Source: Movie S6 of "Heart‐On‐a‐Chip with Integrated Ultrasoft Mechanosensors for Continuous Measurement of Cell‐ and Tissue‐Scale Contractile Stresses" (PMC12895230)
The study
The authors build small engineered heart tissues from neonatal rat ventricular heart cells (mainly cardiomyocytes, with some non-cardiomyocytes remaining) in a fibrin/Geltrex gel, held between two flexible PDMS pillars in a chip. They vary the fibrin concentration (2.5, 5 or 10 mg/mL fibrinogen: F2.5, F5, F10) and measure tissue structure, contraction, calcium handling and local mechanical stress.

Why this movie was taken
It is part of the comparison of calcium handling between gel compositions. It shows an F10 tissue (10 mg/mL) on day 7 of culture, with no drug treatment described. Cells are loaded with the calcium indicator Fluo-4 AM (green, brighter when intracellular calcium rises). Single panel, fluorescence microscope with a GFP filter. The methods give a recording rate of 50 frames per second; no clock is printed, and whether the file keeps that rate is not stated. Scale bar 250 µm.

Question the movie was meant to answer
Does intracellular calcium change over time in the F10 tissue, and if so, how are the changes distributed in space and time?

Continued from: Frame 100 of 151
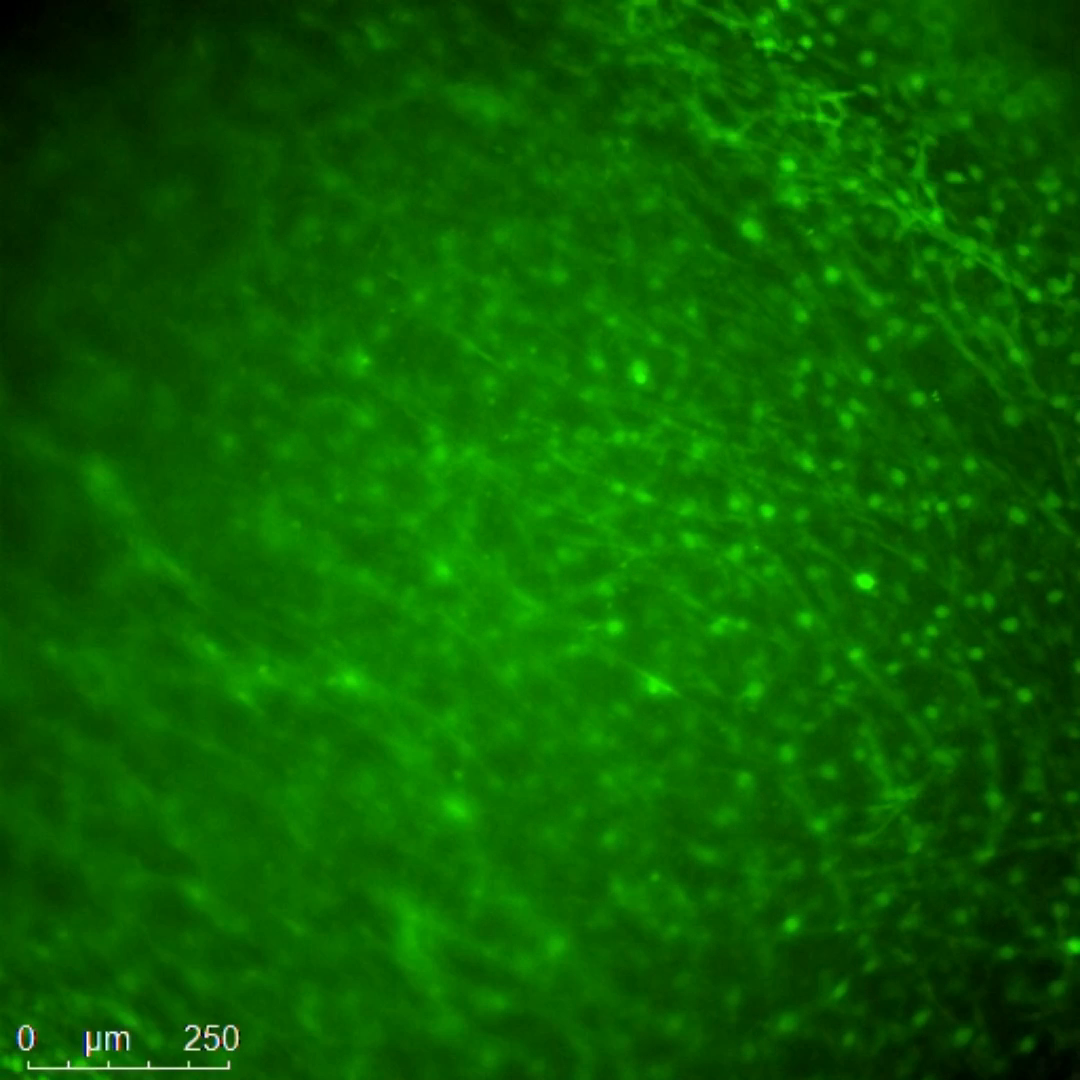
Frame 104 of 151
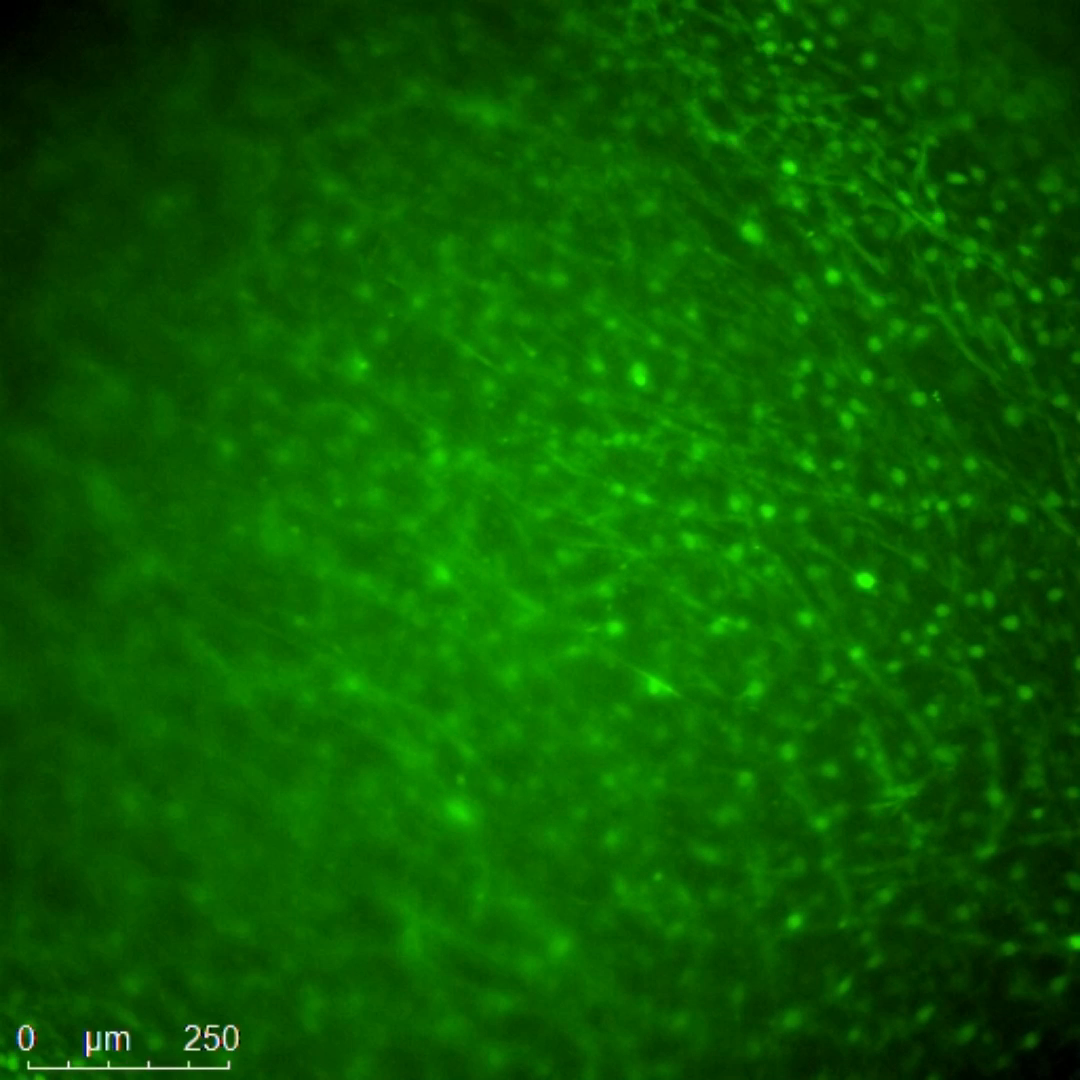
The fourth contraction peaks and relaxes fully while both flanks still hold raised calcium. Cells near the first group, and rounded cells farther away, shift about 5 µm further toward it by frame 102, then move back 4–7 µm to reach rest by frame 104. The first group's branching strands stay strong in Fluo-4 through frame 101 and have about 30% of their rise left at frame 104. The third beat reversed in the same order, so mechanical relaxation ahead of the end of the calcium signal looks repeatable.

On the opposite flank, the strands and patches are strong at frames 99–100, then fade into the diffuse signal by frame 104. Averaged over that flank, the decline takes about as long as in the first group and simply starts a frame earlier, as its rise did. SERCA and the sodium-calcium exchanger therefore seem to clear calcium at similar speeds on both sides; the sharper-looking loss of single strands there probably comes from their position near the edge of focus. The rounded cells ride along without a clear transient.

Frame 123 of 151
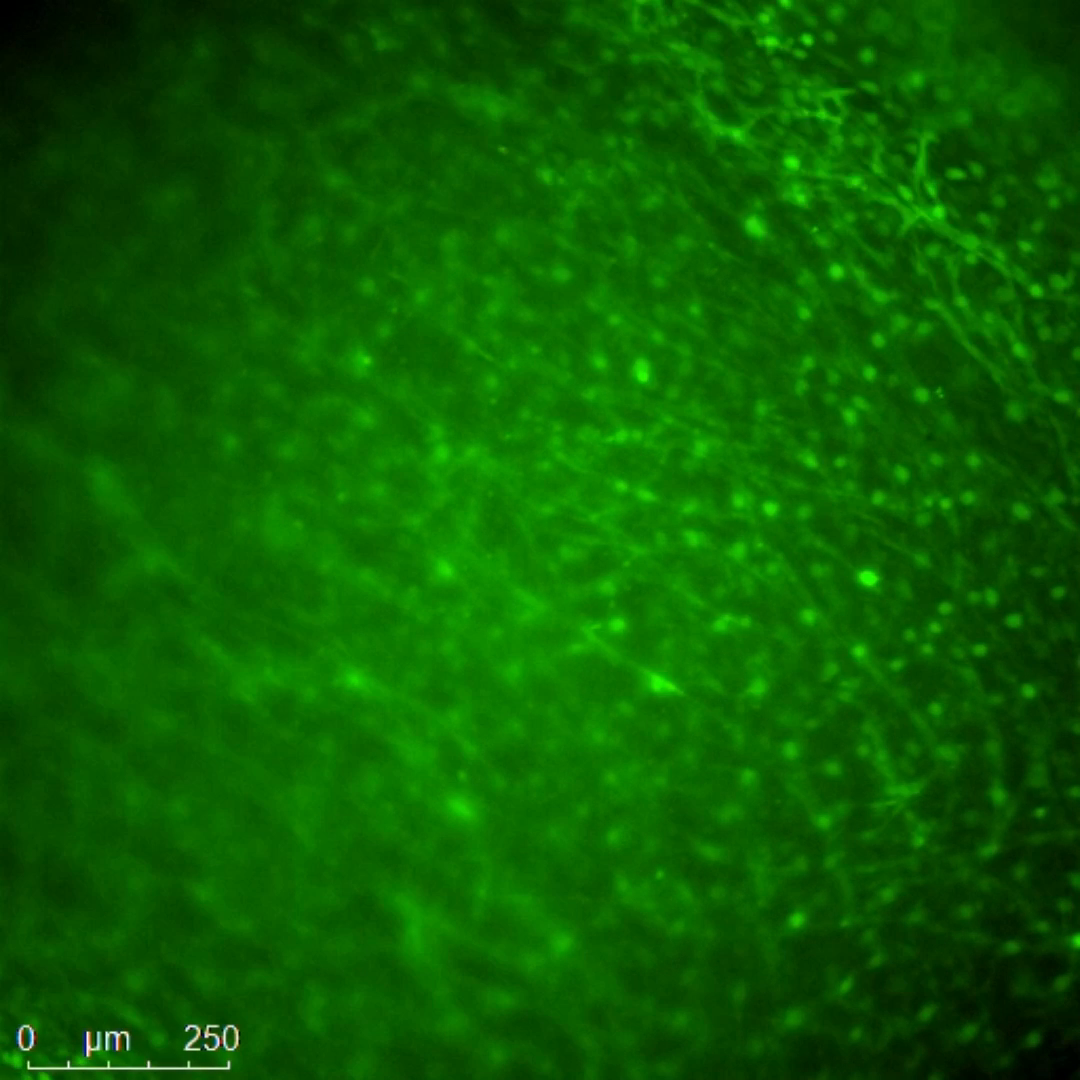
The tissue fires two full beats in quick succession, both led by the opposite flank. Its diffuse patches rise in Fluo-4 at frame 112 and its strands by 113; the first group's branching strands follow strongly at frame 114, about two frames after the patches. The sequence repeats at 119, 120 and 121–122. Each time the far end of the rounded-cell flank lights in between, so excitation may be going around the quiet middle, partly out of view. The first group follows its previous beats by about 14 and then only 8 frames, far less than the 23–41 seen so far, and it captures both times. The second rise starts before calcium has returned to rest and is about a sixth smaller than the fourth beat's. Repeated leading by one flank fits a focus of extra beats there; re-entry is possible but no circuit is traceable.

Cells near the first group shift about 5 µm toward it around frame 114, recover only partly by 117–118, and are pulled back again by 122–123, so the contractions begin to fuse.

The row of cells in the middle that fired near frame 48 fires again at frames 110–113 without the flanks. The rounded cells remain silent.

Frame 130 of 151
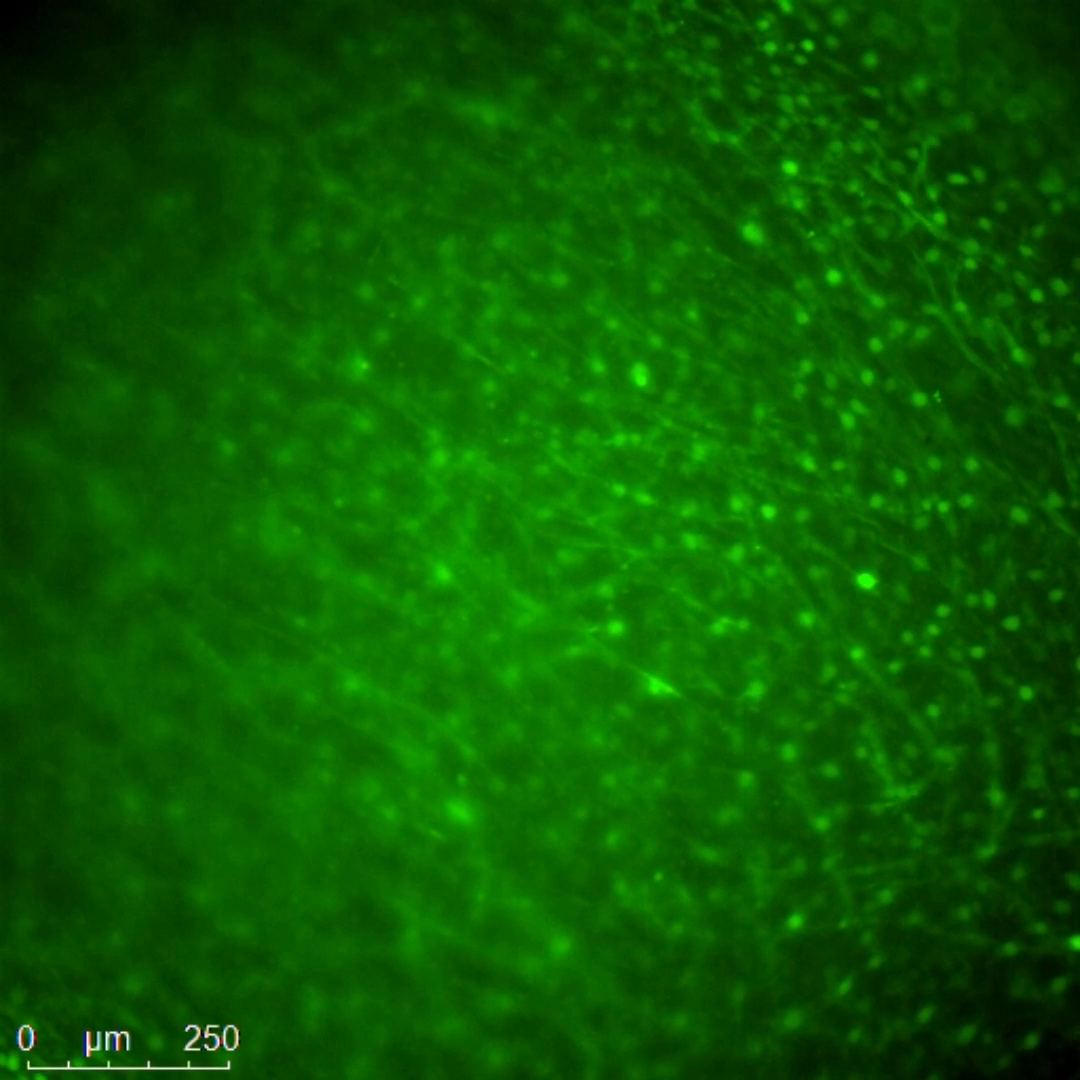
The tissue relaxes from its sixth full beat, and both flanks clear calcium together. The first group's branching strands dim in Fluo-4 within one or two frames of frame 123, then fade more slowly and remain only faintly traceable at frame 130. Cells near them move about 5 µm away from the group, mostly by frame 124, and then hold still; cells farther off return by less. The later fading therefore owes little to motion and probably reflects SERCA and the sodium-calcium exchanger.

This decline is quicker than in the fourth beat: the rise is half gone about two frames after its peak rather than four. A smaller calcium release from stores only partly refilled after such closely spaced beats would explain that, as would a shortened action potential at a short interval, though focus change during recoil, or a lost frame, could exaggerate it.

Strands and diffuse patches on the opposite flank also fade without firing again, so the run of close beats has paused. Small cells near that flank, including the neighbouring pair that fired around frames 84 and 97, light together by frames 128–129, again without the flanks. The rounded cells keep a steady signal.

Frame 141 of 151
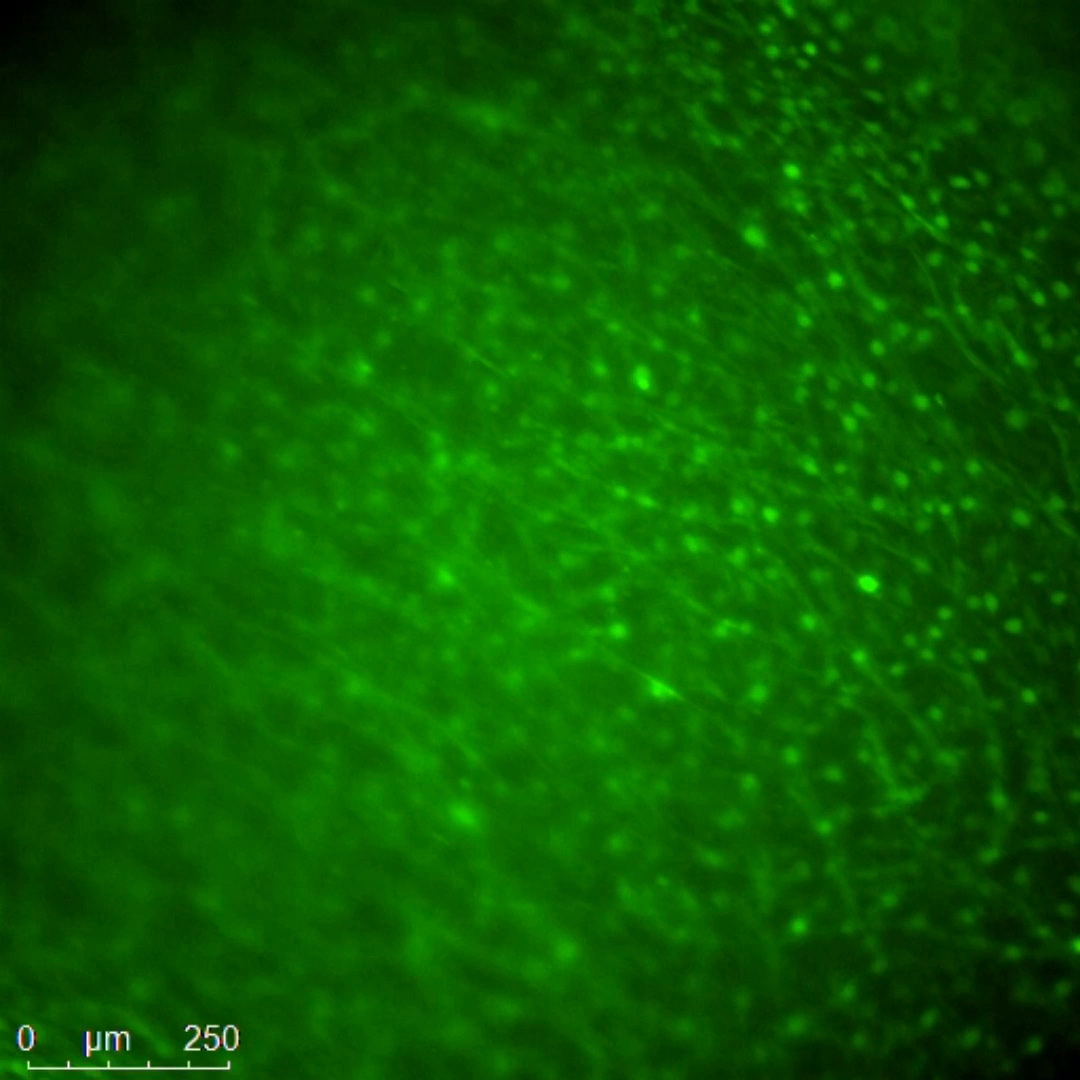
The tissue rests between beats, then starts to contract again at frame 141. Cells hold position through frame 140 while Fluo-4 shows no tissue-wide transient. Against that still background, the thin cell between the middle and the opposite flank fires again at frame 134 and fades by about 140. The neighbouring pair fires again at 137, only about nine frames after its last transient, and a fine process among the rounded cells lights at the same time. These cells fire at different intervals from one another and from the flanks, so they probably run on their own rhythm and are poorly coupled to the main beat; spontaneous sarcoplasmic reticulum release remains an alternative.

At frame 141 the whole view shifts together by about 4 µm along the aligned strands. Diffuse patches on the opposite flank have already made about a third of their Fluo-4 rise, while the first group's branching strands show none. The pull therefore begins with or beyond the opposite flank, as in the second beat, rather than with the first group. The rounded cells themselves are again only carried along.

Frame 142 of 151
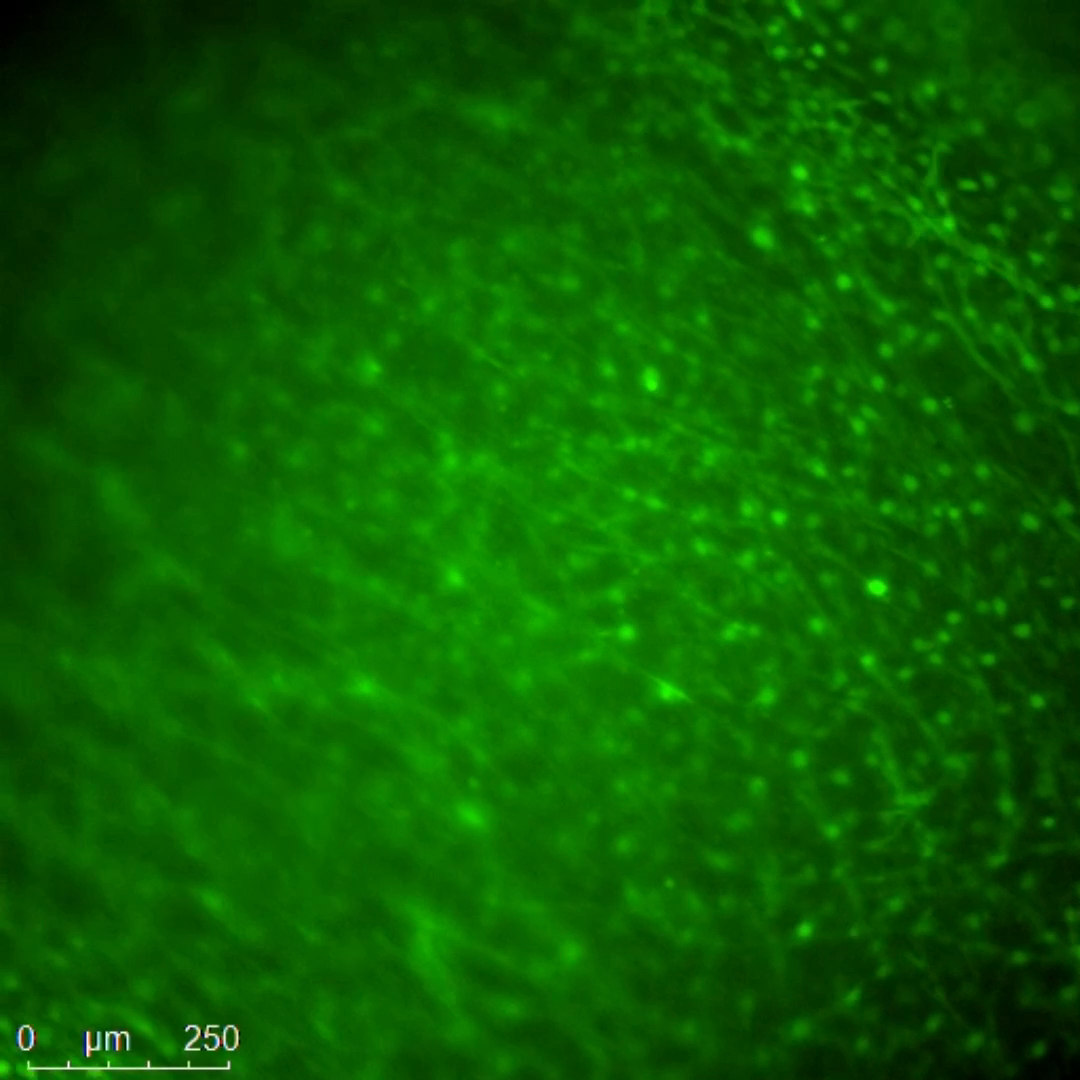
The first group of cardiomyocytes is firing its seventh full transient, just behind the opposite flank. The first group's branching strands, including a junction hardly visible at frame 141, stand out in Fluo-4 one frame later, while the rounded cells beside them change little, so refocusing alone is unlikely. They are a little past half of their rise when the opposite flank's patches are already at their peak, so the opposite flank leads by about half a frame to one frame.

Nearly the whole visible tissue shifts a further 7–11 µm, toward the rounded-cell flank. Because that movement began before the first group's strands brightened, as in the second beat, cardiomyocytes on the opposite flank, deeper or out of view probably contracted first and towed this region. The near-uniform shift fits towing better than local shortening.

This beat follows the first group's last by about 21 frames, roughly 0.4 s at the stated rate. That is longer than the 8- and 14-frame intervals of the preceding run and shorter than the earlier ones, so the rhythm remains irregular.

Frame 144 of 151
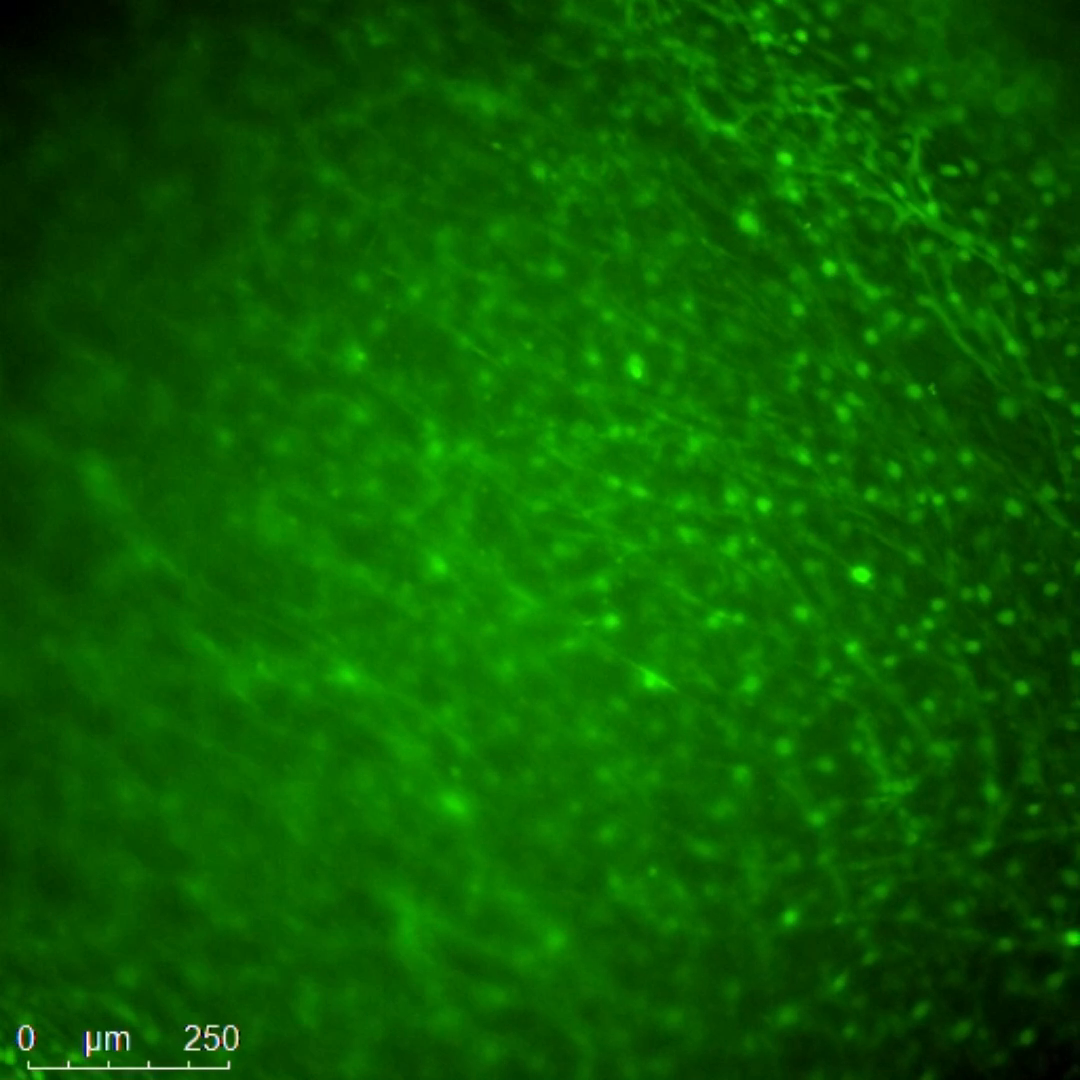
The seventh beat reaches strong calcium activation on both flanks, then swings the whole visible tissue. At frame 143 the first group's branching strands brighten further in Fluo-4 and a long aligned strand on the opposite flank stands out. Cells have turned back by about 7–13 µm by then. By frame 144 rounded cells, middle cells and strands shift together, about another 11–17 µm, roughly along the aligned strands.

That broad uniformity again means the region is being carried rather than shortening locally, and it repeats the second beat. As there, the swing runs through the resting position and ends about 9–12 µm beyond it, while the first group's calcium is still high. Rebound alone would be expected to stop near rest, so an active pull from cardiomyocytes beyond the view on that side is the likelier cause. These two beats, in which the flanks fire within about a frame of each other, also move the tissue farthest.

The opposite flank's strands soften by frame 144 as rounded cells sharpen, so movement in depth probably exaggerates the calcium removal there. The rounded cells show no clear transient.

